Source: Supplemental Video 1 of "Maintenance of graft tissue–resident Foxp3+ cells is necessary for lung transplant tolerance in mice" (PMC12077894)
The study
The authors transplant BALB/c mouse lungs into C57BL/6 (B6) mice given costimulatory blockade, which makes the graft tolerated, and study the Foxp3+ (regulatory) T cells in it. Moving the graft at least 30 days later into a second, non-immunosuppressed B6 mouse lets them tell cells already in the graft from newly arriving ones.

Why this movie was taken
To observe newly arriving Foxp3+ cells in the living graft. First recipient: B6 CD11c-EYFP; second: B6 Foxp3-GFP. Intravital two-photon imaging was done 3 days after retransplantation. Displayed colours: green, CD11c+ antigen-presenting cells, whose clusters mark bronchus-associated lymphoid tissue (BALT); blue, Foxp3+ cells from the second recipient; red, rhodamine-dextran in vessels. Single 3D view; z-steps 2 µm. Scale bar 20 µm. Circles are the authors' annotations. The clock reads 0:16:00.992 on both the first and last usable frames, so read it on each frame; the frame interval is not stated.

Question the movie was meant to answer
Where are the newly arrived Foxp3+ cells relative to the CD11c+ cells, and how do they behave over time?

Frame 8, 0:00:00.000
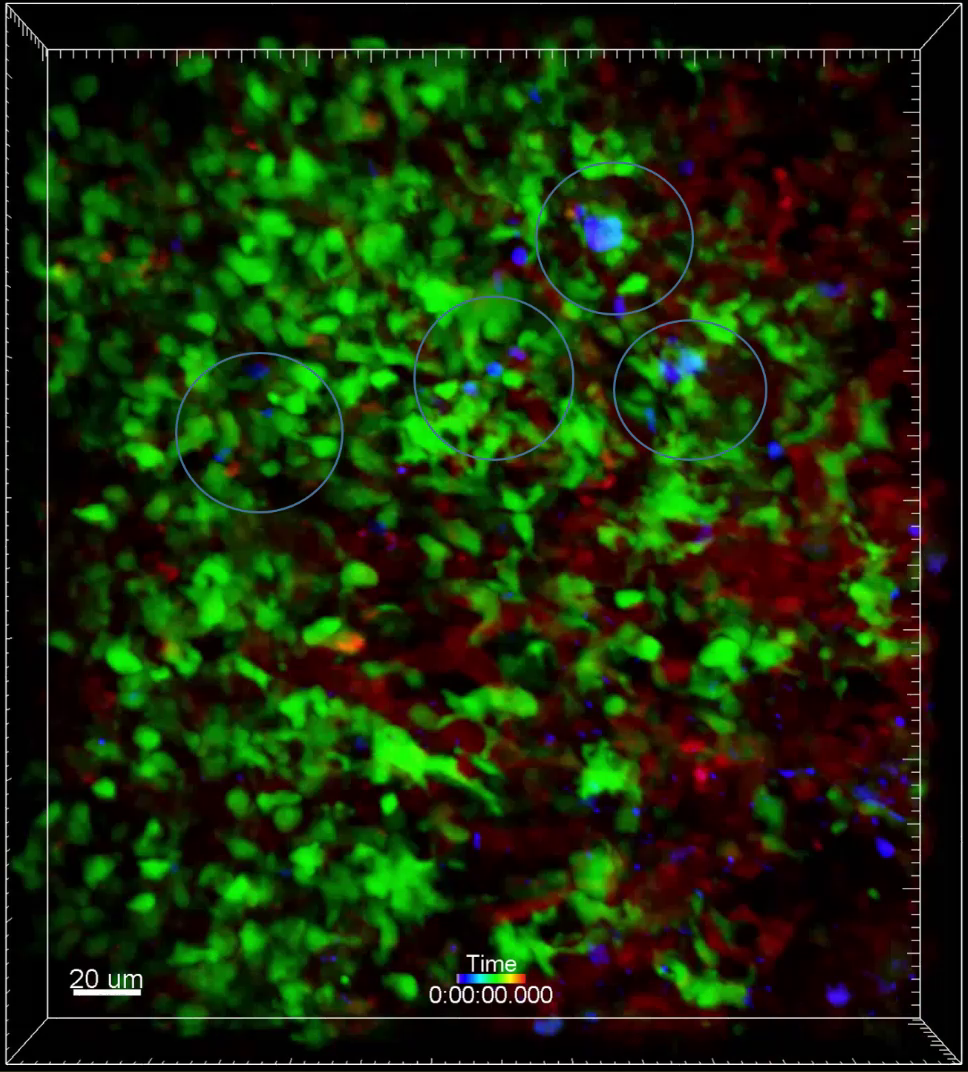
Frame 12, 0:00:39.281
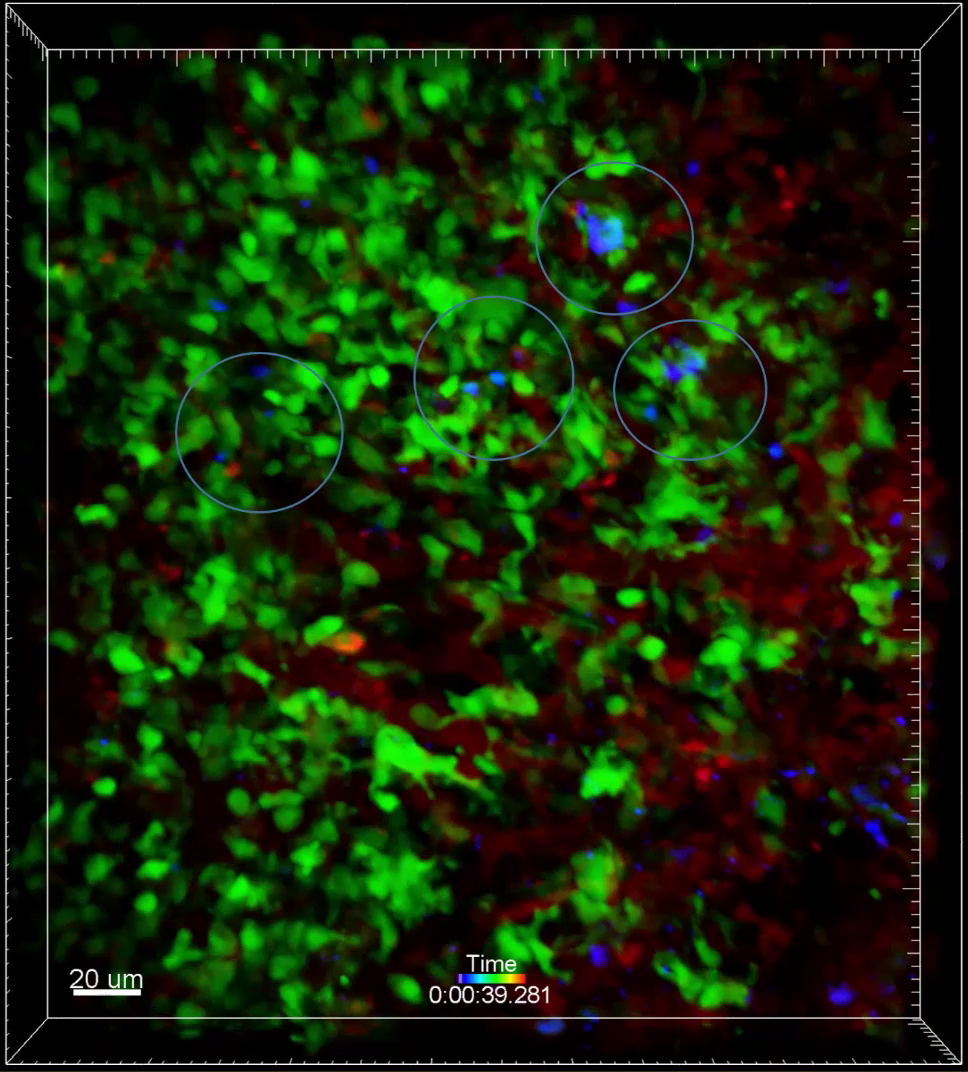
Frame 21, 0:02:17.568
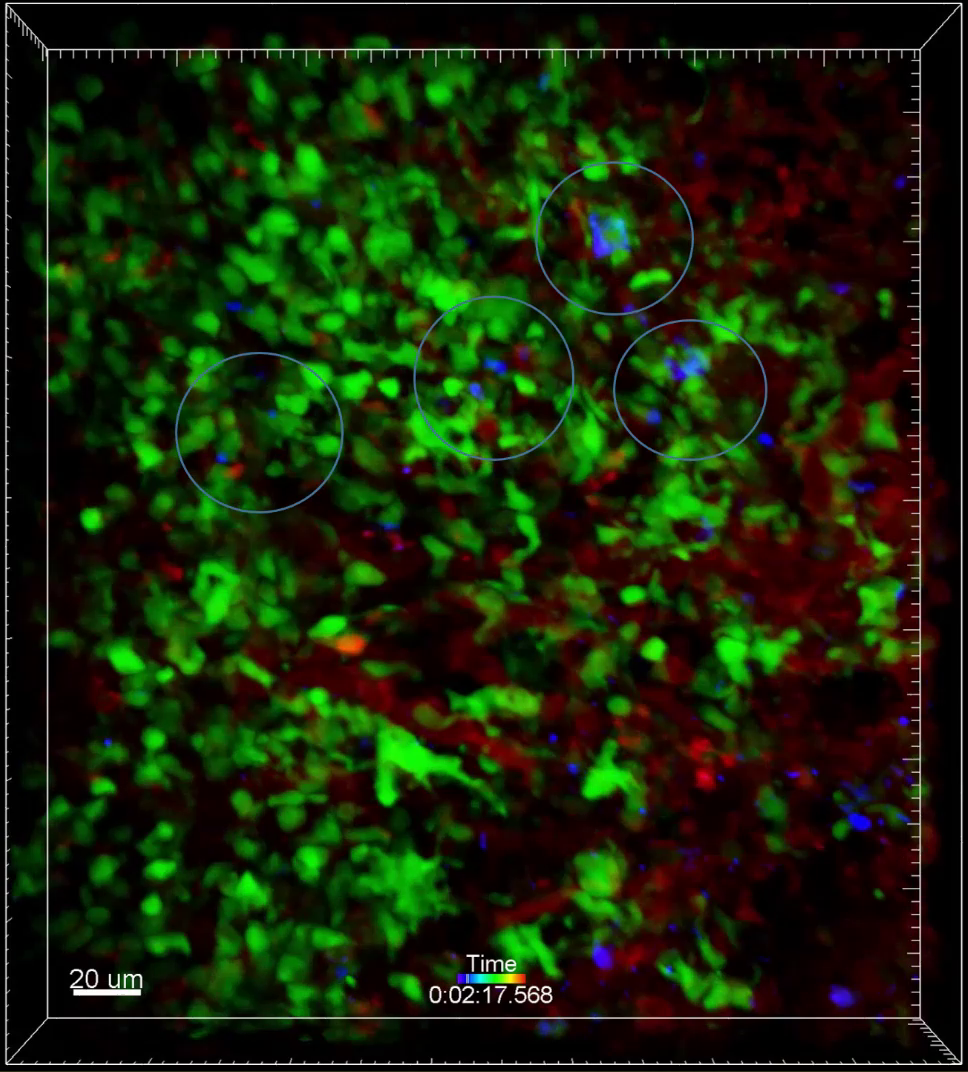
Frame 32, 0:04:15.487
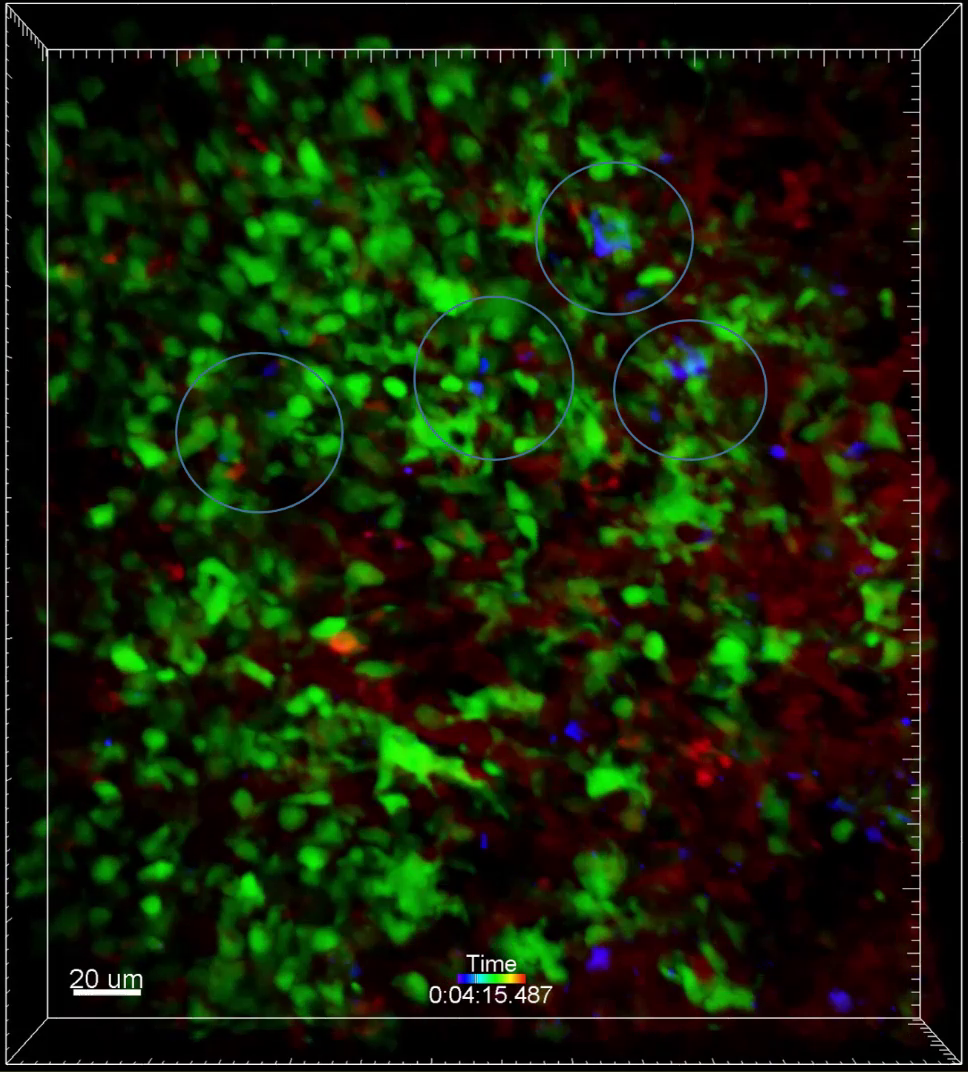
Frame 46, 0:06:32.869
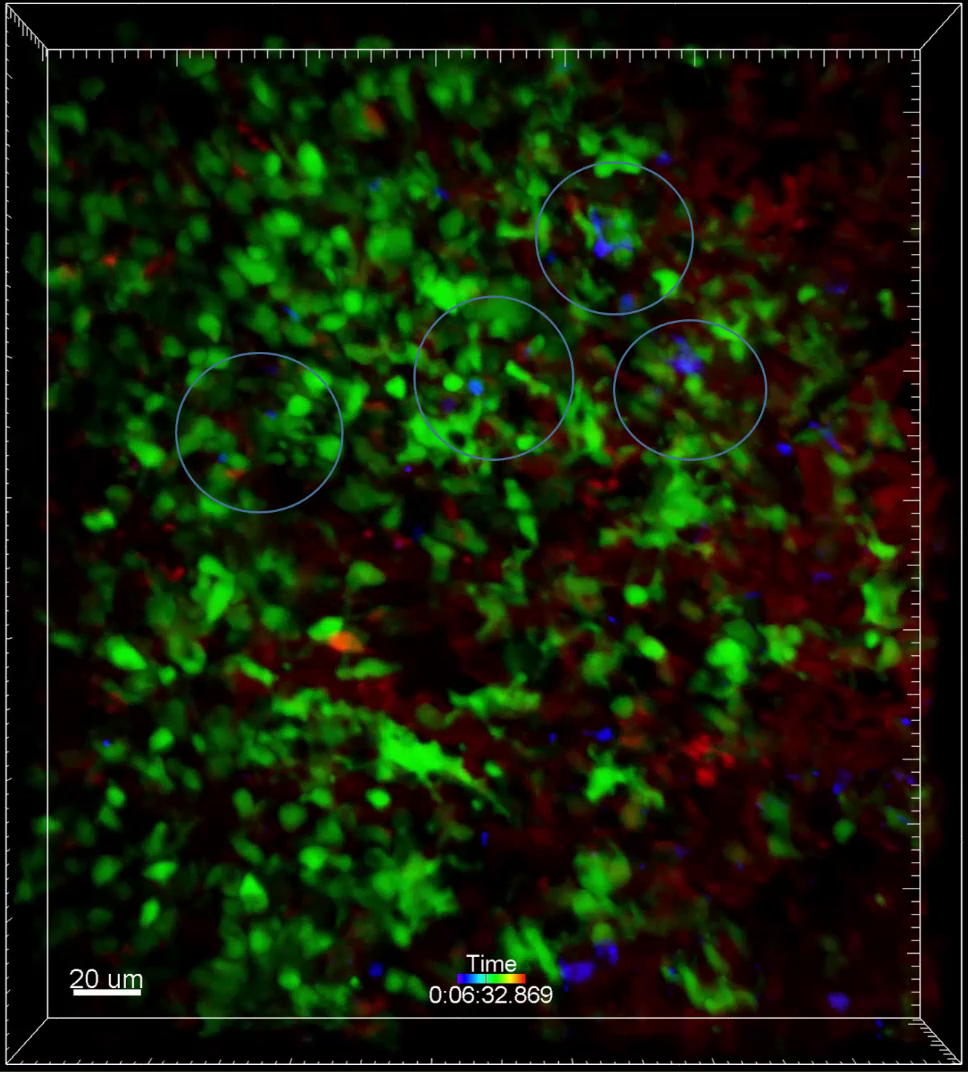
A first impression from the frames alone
A CD11c+ cell migrates from beside the upper Foxp3+ group to a stop between the two groups, where a Foxp3+ cell later joins it. Frames: this cell starts as an elongated body inside the circle. It slides roughly 10-15 µm toward the rim by about 8:30, rounding up near 6:30-7:30, then stays there. A Foxp3+ signal lies just below it through about 6:30 and is weak or gone when the cell has rounded. Another Foxp3+ signal settles against it from about 15:02. Neighbouring CD11c+ cells and a fixed speck below the central circle hold position, so tissue drift is unlikely. This qualifies the earlier reading of CD11c+ cells as a passive scaffold. Inference: antigen-presenting cells may also move between Foxp3+ sites, and losing a Foxp3+ neighbour might coincide with a change in CD11c+ cell shape. A single cell cannot show causality.

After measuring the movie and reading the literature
One CD11c+ cell crawls near regulatory T cells
In a tolerated mouse lung graft, one cell with an antigen-presenting-cell marker really crawled about 13 micrometres and changed shape, but one cell cannot show that regulatory T cells guided it, and contacts across the area were about as frequent as random placement would give.

The tests that would link this cell's behaviour to Foxp3+ cells could not be run: they need raw 3D stacks and many tracked cells. The one population test I could run went against a special link: 55% of 138 Foxp3+ objects lay within 1 um of bright CD11c signal, against 52% after random shifts. Projection inflates both figures.

What is seen, in one cell, holds up. The bright CD11c+ cell low in the uppermost circle is continuous at 49 of 49 distinct time points. It travels 14.6 um by frame 61, or 13.2 um after whole-field drift is removed, at under 2 um/min, then draws back 3.5 um and hovers. It had the third largest displacement of 159 simple tracks. Several of 11 neighbouring tracks also moved rightward, but by 15 px or less against its 34 px. So it crawls, though part of the distance may be local shift, and two cells at different depths cannot be fully excluded.

Its shape changes from a bean to nearly round by frame 48, then long again by frame 63. Rounding begins as a Foxp3+ body below becomes separated, the gap growing from 3 to 8.4 um between frames 40 and 46. That is one coincidence. Against it, the cell stretches again without a separate Foxp3+ cell beside it, does not change shape at the later contact, and was already moderately round at frame 8 beside Foxp3+ signal. The early body was within 2 um at only 6 of 17 time points, and its dimming may be bleaching. The later Foxp3+ arrival is real, but contact covers only the last 3 time points.

Travel between the groups is not shown. The net path is sideways, 13 um right and under 1 um down; the cell pulls back, never reaches the lower group, and part of the approach is that group's own shift. Cause, direction-finding and cell type are untested.

Movie 3 offers one ambiguous parallel, so there are 0 clean repeats in 1 testable movie; movie 2 has no CD11c label.

Figure 3A, the figure of this experiment, is a single still with arrows elsewhere, and the text passages found report contacts only. Figures 1D and 5A, from related experiments, were read by legend only. The nearest paper opened, PMC3606384, already reports CD11c+ lung cells moving at a few um/min, and PMC9560158 describes motile dendritic cells beside stationary macrophages. What is new is only the setting: one such cell in a tolerant lung graft.

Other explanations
Probabilities are rough and partly overlap.
1. Drift or local tissue shift as the main cause: about 5%. For: several of 11 neighbouring tracks also go rightward, up to 14.7 px. Against: this cell goes 34 px, local registration gives 3-4 px.
2. Two cells at different depths: about 8%, not excluded without 3D. For: single projection; rounding with area growth (354 to 594 px) could partly be turning or rising. Against: continuous body and brightness at 49 of 49 time points.
3. Rounding caused by losing the Foxp3+ neighbour: about 5%. For: 1 coincidence. Against: re-elongation without a neighbour, no change at the later contact, moderately round at the start beside Foxp3+ signal.
4. Directed travel between Foxp3+ groups: about 5%. For: it ends farther from the upper and nearer the lower group. Against: net path 13.1 um right and 0.4 um down, it pulls back, never reaches the lower group, and part of the approach is the group's own shift.
5. Intravascular crawling: about 3%, not measured along the path. For: brief red tinge (59 at frame 61 against about 30). Against: the tinge does not last.

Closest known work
Nearest: PMC3606384 (passages opened): two-photon lungs of CD11c-eYFP mice; eYFP+ cells mean 3.5-5.7 um/min, after influenza 2.6 (day 1) and 5.1 (day 3) um/min, with sphericity and T-DC contact times. Same: motile CD11c+ lung cells. Differs: excised lung, infection, no Tregs or graft. What is left as new: one such cell seen in BALT of a tolerant, retransplanted lung in vivo, near new Foxp3+ cells.
PMC9560158 (opened): lung CD11c-YFP+ DCs move whole cell bodies, bronchus-associated macrophages probe in place. Differs: lung slices from naive mice.
PMC3458805 (opened): motile CD11c-EYFP+ airway DCs in slices; nerve/asthma setting.
PMC11835794 (opened): review, BALT in lung grafts with Foxp3+ often near CD11c+ cells; no motility in passages found.
PMC12077894 (source, opened): contacts only.
PMC4855688 (abstract opening only): in vitro T-DC contact times with Tregs.

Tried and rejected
Drift as the explanation. First blue mask, contaminated by the annotation circles; redone with circles masked, where the nearest late signal at 4-6 um is the lower group's upper extension, not a separate cell. A linked LoG tracker over all green blobs broke this cell's track (5.5 um at most), so it misses the case seen by eye; its 'none of 254 over 10 um' is not used as a negative. The simpler tracker recovered this cell, but some of its other large movers may be identity jumps. Movie 3's parallel was not counted.

